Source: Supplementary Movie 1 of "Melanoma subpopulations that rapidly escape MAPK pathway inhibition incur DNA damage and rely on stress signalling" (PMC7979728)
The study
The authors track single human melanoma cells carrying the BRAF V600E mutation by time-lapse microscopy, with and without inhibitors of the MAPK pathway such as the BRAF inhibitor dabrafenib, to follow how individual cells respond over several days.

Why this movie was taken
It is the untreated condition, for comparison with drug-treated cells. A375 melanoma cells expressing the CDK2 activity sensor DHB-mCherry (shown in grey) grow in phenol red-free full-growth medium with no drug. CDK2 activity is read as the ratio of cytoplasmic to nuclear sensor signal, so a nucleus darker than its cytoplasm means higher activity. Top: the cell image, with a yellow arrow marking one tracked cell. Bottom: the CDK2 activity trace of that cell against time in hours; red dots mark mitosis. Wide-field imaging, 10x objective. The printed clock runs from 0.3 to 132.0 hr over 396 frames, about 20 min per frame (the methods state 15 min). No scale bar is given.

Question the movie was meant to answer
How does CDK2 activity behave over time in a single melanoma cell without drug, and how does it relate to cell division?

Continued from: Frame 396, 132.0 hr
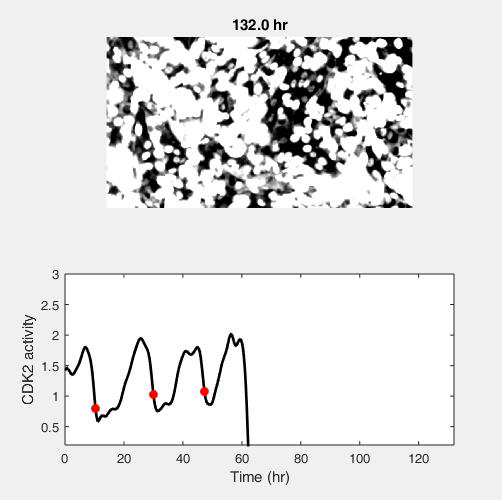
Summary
These A375 melanoma cells cycle without drug, unsynchronised. In other work, BRAF V600E keeps ERK active, ERK raises cyclin D, and Rb inactivation lets cyclins E and A activate CDK2; none of these steps is measured here. CDK2 moves DHB-mCherry out of the nucleus.

The tracked cell began with CDK2 activity near 1.45, reached 1.8 by 7 hr and divided near 10 hr. Its followed descendants divided near 30 and 47 hr. Each time activity fell to 0.6–0.9, then climbed to 1.8–2.0. After a fourth peak near 56 hr the cell rounded at 61.7 hr and split in two at 62.0 hr. Tracking ended just then, so this division is unmarked and the trace's final plunge is probably not biological.

The sparse culture became crowded by 61.7 hr. Many attached cells still had dark nuclei near 98 hr, and some at 103.3 hr. By 118–132 hr the layer was probably a mix of low-CDK2 and fewer CDK2-active cells, though saturated signal and field-wide brightness changes prevent counting.

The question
Without drug, CDK2 activity oscillates with division. It rises over hours in interphase, peaks before mitosis, drops across it, and rises again in the followed daughter after a short low period, with no lasting quiescence. The movie answers this clearly for one lineage over about 62 hr, and only partly for the population. The trace shows three marked mitoses, each on a falling flank, and a fourth peak; the images at 6, 11.3, 25.5, 31 and 62.0 hr show matching nuclear changes and divisions. The lows of 0.60, 0.76 and 0.86 stay above 0.5, the cut-off used for CDK2-low cells in MCF10A (PMC5608403), though scales may differ between cell lines. In the study's dabrafenib movie, a tracked cell falls to about 0.3 after one division and stays low for days. The exact moment CDK2 falls is uncertain: nuclear envelope breakdown mixes the sensor, and smoothing makes the trace fall while the nucleus is still dark (46.7 and 61.3 hr). This movie alone shows correlation; it does not test whether CDK2 or BRAF causes division.

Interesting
First, the low period shortened from about 8 to 6 to under 3 hr, the minimum rose from 0.6 to 0.86, and cycles shortened from 20 to 17 to about 14.5 hr. Daughters may inherit more cyclin D or less p21; p21 does pass from mother to daughters in RPE1 cells (PMC5364389). Stray light from crowding could bias the ratio, but not the shortening division times. Confidence is low to moderate: one lineage. Test by tracking many lineages at fixed density with p21 and cyclin D1 reporters.

Second, some untreated cells probably rest beside cycling ones. One enlarged cell kept a large, sensor-filled nucleus from about 53 to 84 hr without dividing, while the tracked lineage needed 14.5 hr per cycle; late in the movie, groups of nuclear-sized bright ovals sat beside CDK2-active cells (125.7–130.3 hr). Spontaneous exit or polyploidy could explain the large cell, and local contact or depleted mitogens the late groups. Confidence is moderate for low CDK2, low for its cause. Test by replacing medium, varying density, and staining p27, phospho-Rb, EdU and DNA content.

Third, one large cell appeared to hold two dark nuclei at about 77–80 hr, suggesting failed cytokinesis followed by CDK2 activity. Confidence is low, because overlapping cells could look alike. Test with histone and membrane markers at higher magnification.

